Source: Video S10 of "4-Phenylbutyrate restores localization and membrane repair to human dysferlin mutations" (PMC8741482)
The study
Dysferlin is a membrane protein involved in skeletal muscle membrane repair. The authors study patient missense mutations and test whether small molecules, including 4-phenylbutyrate (4-PBA), affect the mutant proteins. They wound cultured myotubes and mouse muscle fibres with a laser.

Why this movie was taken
It belongs to a set comparing wild-type fibres with fibres from MMex38 mice (homozygous for dysferlin L1360P), each treated with DMSO vehicle or 1 mM 4-PBA for 24 h in culture. This one is probably MMex38 with DMSO (if Video S11, MMex38 with 4-PBA). The fibre comes from extensor digitorum longus muscle. Green is FM1-43, a normally membrane-impermeant dye in the calcium-containing bath. The white arrow marks the site wounded with a 405 nm laser. Single confocal panel; the methods give 1.1 s per frame for about 3 min, starting before wounding. No scale given.

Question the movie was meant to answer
How does FM1-43 signal in and around the fibre change over time after a laser wound?

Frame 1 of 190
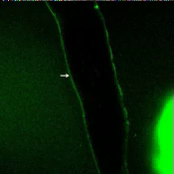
This is a single muscle fibre from the mouse extensor digitorum longus, still intact and sealed before the laser strikes. FM1-43 barely fluoresces in water but brightens when it inserts into lipid, and it cannot readily cross a bilayer. Here it outlines the sarcolemma along both flanks as thin, continuous lines, while the cytoplasm between them stays dark. The membrane at the arrow looks no different from its neighbours, so this is the baseline.

A tear would let in calcium and dye together. From other work, calcium triggers repair: annexins gather at the lesion, and dysferlin, a membrane-anchored protein with calcium- and phospholipid-binding C2 domains, helps membrane or vesicles close it. Dye that enters lights up internal membranes, so the growth of signal inside reports how long and how widely the fibre leaks; a plateau would suggest sealing. This fibre probably carries dysferlin L1360P, which is thought to misfold and be degraded, leaving little for repair; whether it was given vehicle or 4-PBA is uncertain.

The saturated body beside the fibre is probably a dead or damaged fibre whose internal membranes have already taken up dye, showing what unrestrained entry looks like.

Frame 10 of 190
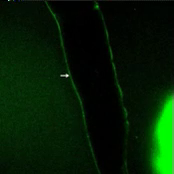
The fibre remains sealed: over these roughly ten seconds FM1-43 stays confined to the two flanks of the sarcolemma, and the cytoplasm, including the strip just beneath the arrow, is as dark as at the start. Either the laser has not yet fired or it has not made a hole that passes detectable dye; an unbroken membrane line at the target favours the first.

The steadiness is useful in itself. If this fibre carries dysferlin L1360P, its resting membrane still keeps the dye out on this timescale, which fits the view from other work that dysferlin loss mainly impairs resealing rather than making the undisturbed sarcolemma leaky. The fibre also holds its position and outline, with no sign of contraction, so later signal at the arrow can be compared directly with this flat baseline.

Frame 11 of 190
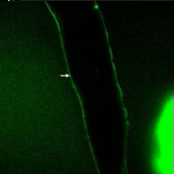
The sarcolemma has probably just been hit. A small focus of FM1-43 signal appears exactly at the arrow, on membrane that matched its neighbours one frame earlier. The simplest reading is that the laser has disrupted the bilayer here, and the dye is binding newly exposed or disordered lipid at the lesion. The bath and both flanks also step up in this frame, mostly by about 5 to 15 per cent, perhaps because bleached dye was replaced during a pause for the laser, but the focus gains clearly more than that. Scattered or laser-excited light at the target could look the same, so one frame cannot settle it. A real wound should keep brightening and spread inward.

The cytoplasm beneath the spot is still dark, so little dye has yet reached internal membranes such as the sarcoplasmic reticulum and T-tubules. Calcium, much smaller and driven in by a steep gradient, would probably enter ahead of visible dye, but nothing here reports it. The fibre shows no obvious local contraction, and this says nothing yet about its ability to reseal.

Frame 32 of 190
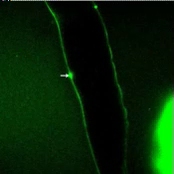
The fibre is wounded and is still gaining dye at the lesion. Over about 23 seconds the faint focus at the arrow becomes a bright cap that enlarges at every step and bulges into the cytoplasm, which supports a real membrane breach over the scattered-light alternative raised earlier. FM1-43 is probably entering and binding membranes just under the sarcolemma, such as sarcoplasmic reticulum, T-tubules and mitochondria. Vesicles or membrane gathering at the wound as part of repair would also add signal here, and the dye cannot tell these apart.

The signal stays local, and the deeper cytoplasm remains dark. That suggests a small hole, with abundant internal lipid trapping dye near its entry point. No plateau has appeared, so there is no sign of sealing yet, though dye already inside could keep brightening for a while after closure. The wounded flank's sarcolemma also brightens modestly, perhaps from continued dye loading or slight focus change. The fibre holds its shape, with no obvious contraction.

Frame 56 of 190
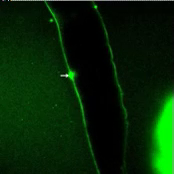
About 50 seconds after wounding, the fibre is still accumulating FM1-43 at the lesion, so there is still no evidence that it has resealed. Over these 26 seconds or so the bright cap thickens gradually, reaches further into the cytoplasm and gains a faint inner fringe, with no sudden jump. Its core is now saturated, so its spread is a better guide than its brightness.

A persistent small leak, with dye binding nearby internal membranes before it can travel far, would explain this slow inward advance. Redistribution of dye already inside, or membrane gathering at the wound, could contribute, so growth alone does not prove the hole is open. Most of the cytoplasm remains dark, and the fibre keeps its shape, with no obvious contracture. The damage therefore appears contained, even if poorly repaired. That would fit a shortage of dysferlin, but one fibre of uncertain treatment, without its wild-type comparison, cannot show it.

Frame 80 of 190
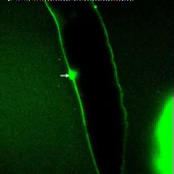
About 76 seconds after the wound, the fibre is still taking up FM1-43 or spreading it from the lesion at about the earlier pace, so it shows no sealing plateau. The faint inner fringe of the earlier cap has filled to full brightness, and an angular lobe now points deeper into the cytoplasm. The advance is gradual, with no second burst, and the sarcolemma on either side remains thin and continuous, so the tear is not visibly unzipping along the fibre. That wounded flank is now about twice as bright as before the hit along its whole visible length, more than the bath or most of the opposite flank, and a faint haze has appeared beneath it at the fibre's upper shoulder.

The slowness is informative. A freely diffusing small molecule could probably cross a muscle fibre within this time, yet the bright cap spans only about a seventh of the width, or a fifth with its faint fringe. Binding must be holding the dye back: each layer of internal membrane, probably sarcoplasmic reticulum and mitochondria, has to load before much dye passes deeper. The uneven front might follow local membrane arrangement between myofibrils, though repair membrane gathering there could look similar. The saturated core hides any slowing of entry at the hole itself.

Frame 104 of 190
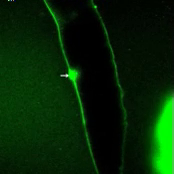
About 100 seconds after wounding, the fibre's dye-loaded zone is still enlarging steadily: over these 26 seconds its area and its depth each grow by about a quarter. The notch beside the angular lobe has largely filled, the lobe has broadened, and its faint fringe reaches deeper, with a small bright spot at the inner edge that could be a membrane cluster or vesicle. These changes build gradually, so there is still no sign of sealing.

The front moves inward a little more slowly than before, but that need not mean the hole is closing. As dye spreads inward from one point, each new shell contains more internal membrane, so even a constant leak would push the front more slowly; dye already inside could also redistribute after closure.

The haze inside the fibre at its upper shoulder also strengthens, and a weaker patch next to it begins to show. Dark cytoplasm separates both from the wound, so they are probably not dye spreading from the lesion. The fibre's outline changes too: it is now about 4 per cent narrower toward its lower end and 3 per cent wider just above the wound, while the neighbouring bright body has not moved. A shift of the fibre surface into focus could therefore explain the haze, but slow dye loading of membrane there is also possible.

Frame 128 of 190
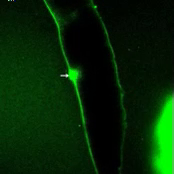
Just over two minutes after wounding, the fibre is still loading dye into internal membranes around the lesion, with no clear plateau. The angular lobe has become a blunter, more evenly saturated block. The small bright spot at its inner edge no longer stands apart, and the faint fringe reaches slightly deeper. That spot was therefore probably a membrane cluster that loaded early and was then overtaken by the front, although a vesicle merging with repair membrane could look the same.

The patch grows by nearly a fifth both inward and along the fibre, as expected if dye spreads in all directions from one small entry point. A hole lengthening along the sarcolemma should stretch the patch mainly along the flank, and that is not seen. Slow leakage through a persistent small hole remains the simplest explanation, but inward redistribution after closure is still possible.

The haze at the upper shoulder brightens by about a third, and the patch next to it nearly doubles, still separated from the wound by dark cytoplasm. Such slow growth in place fits gradual staining of a surface fold or other membrane there at least as well as a change of focus.

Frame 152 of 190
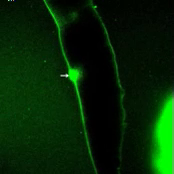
About two and a half minutes after wounding, the fibre's dye-loaded zone is still creeping inward, so FM1-43 uptake or redistribution has not visibly stopped. Over these 26 seconds the saturated block gains a thin margin on its deep side, and the faint fringe extends a little deeper and slightly further along the fibre. The continued advance weakens the case for prompt, complete sealing. It cannot exclude a late closure, because dye already bound to internal membranes can keep exchanging between them and moving down its gradient.

The wounded sarcolemma remains continuous on either side and most of the cytoplasm stays dark, so the injury is still local. Dye confinement does not show that calcium is equally confined.

The haze at the upper shoulder now includes a more distinct patch that brightens gradually in place. Simple focus drift is therefore a less complete explanation; slow dye loading of a surface fold or of membrane there is also plausible. Dark cytoplasm still separates it from the wound.

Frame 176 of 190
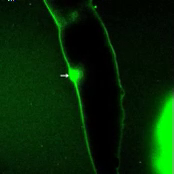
About three minutes after wounding, the fibre is still loading FM1-43 into internal membranes at the lesion, at about the same pace as in the previous interval. Over these 26 seconds the dye-loaded area grows by roughly a seventh. The saturated block fills out on its deep side and a little along the flank, and the fringe beyond it becomes more distinct, with a curved outer edge. That edge could follow a membrane-rich structure taking up dye ahead of the main front, such as clustered mitochondria or a nuclear envelope, but it is too faint to identify.

The front moves inward at under half its speed in the first minute. Partial sealing could explain this, but so could dye trapping in an ever-larger volume of membrane, so the fibre gives no firm evidence of repair. Most of the cytoplasm remains dark.

The patch at the upper shoulder brightens by about 40 per cent and is still separate from the wound. The fibre is also slowly changing shape, now about 9 per cent narrower toward its lower end and 6 per cent wider just above the wound. On the opposite flank near that lower end, a small thin-walled dark pocket has become clear, perhaps a bleb or fold of the sarcolemma or an unlabelled attached cell. Slow local contraction could produce this reshaping, but nothing here reports calcium or sarcomere length.

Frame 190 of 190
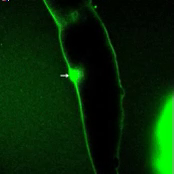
The fibre ends the recording, about 3 min 15 s after wounding, with its lesion still gaining FM1-43. Over these last 15 seconds the dye-loaded area grows by about 5 per cent, only a little slower than in the interval before. The saturated block gains a thin margin on its deep side, and the fringe beyond it becomes more even. The curved edge noted earlier now blends into that fringe, which weakens the idea of a distinct nucleus or mitochondrial cluster there. The upper-shoulder patch also brightens further.

Across the whole movie, entry began abruptly, and the front moved inward fastest in the first minute, then at under half that speed without ever stopping. That pattern fits a persistent or slowly closing hole whose dye is trapped by nearby internal membranes, and gives no sign of prompt sealing. Because the core is saturated and bound dye can redistribute, it cannot date any closure. Dye from the wound stayed local, but the fibre itself slowly reshaped, ending about a tenth narrower at both ends of the visible stretch and 6 to 7 per cent wider just above the wound. A slow contraction is possible. Linking the prolonged loading to dysferlin L1360P, or judging 4-PBA, would need the matched wild-type and treated fibres.

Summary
The sarcolemma keeps FM1-43 and calcium out. When it tears, both can enter, and in other work calcium drives repair involving dysferlin and annexins; without dysferlin, resealing is slower and leak is greater (PMC13464014). Dye that enters lights up internal membranes. For the first ten frames this fibre stayed sealed. A focus appeared at the arrow in frame 11 and became a bright cap by frame 32 (about 23 s after wounding). By frame 80 (76 s) the cap had an angular inner lobe and reached about a seventh of the way across the fibre. It was a saturated block with a fringe by frame 152 (155 s) and was still growing at frame 190 (197 s), when the bright zone reached about a quarter of the width, or nearly a third with its fringe. Most of the cytoplasm stayed dark. Internal membranes probably trapped dye near a small hole that stayed open or closed slowly.

The fibre also changed shape slowly after wounding. By the end it was about a tenth narrower toward both ends of the visible stretch and 6 to 7 per cent wider just above the wound. The neighbouring bright body stayed in place, so movement of the whole field does not explain this. Slow contraction is possible, but not shown.

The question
The movie answers this largely. Inside the fibre, FM1-43 is absent before wounding (frame 1), appears at the lesion within about one frame (frame 11) and grows through every later interval. The front moves inward fastest in the first minute, then at under half that speed, with no plateau by frame 190. Around the lesion, the wounded flank's sarcolemma doubles in brightness by about frame 80 and then nearly levels off. Distant cytoplasm stays mostly dark, and a separate patch develops at the upper shoulder.

The time course of spread is clear, but the amount of dye entering is not, because the core saturates. The frames cannot show whether or when the hole closed. In two other fibres of this set the wound patch stayed much smaller, about a sixth of the added signal in one and a faint dot in the other. Their genotype and treatment are known only from file order and their display gain may differ, so this fits a poorly repairing fibre here but cannot prove an effect of L1360P or 4-PBA.

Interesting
1. The upper-shoulder haze is faintly visible by frame 56, and the patch beside it brightens about tenfold from frame 80 to 190, when it looks ring-like. A weak band by then links it toward both flanks, and dark cytoplasm separates it from the wound. It could be a surface fold across the fibre, a dye-loaded nuclear envelope or a second slow leak. Its presence is certain, its identity is not. Z-stacks with a nuclear stain and unwounded, imaged controls would test this.

2. The wounded flank's sarcolemma roughly doubles in brightness, while most of the opposite flank gains far less and the bath about 30 per cent. The gain is nearly the same far from the wound as near it, being only somewhat larger right beside it, which argues against dye spreading along the membrane from the lesion as the main cause. Continued staining of that side or a focus change there could explain it. Confidence in the cause is low. Unwounded, imaged fibres and z-stacks would test it.

3. The fibre's reshaping builds gradually after wounding, and from about frame 150 a small thin-walled dark pocket forms on the far flank near the lower end. Calcium entry could drive slow local contraction that folds or blebs the membrane. The change is certain, the cause is a guess: another fibre in this set also narrows at one end around a much smaller wound patch. Calcium imaging, sarcomere-length tracking and a myosin inhibitor would test for contraction.

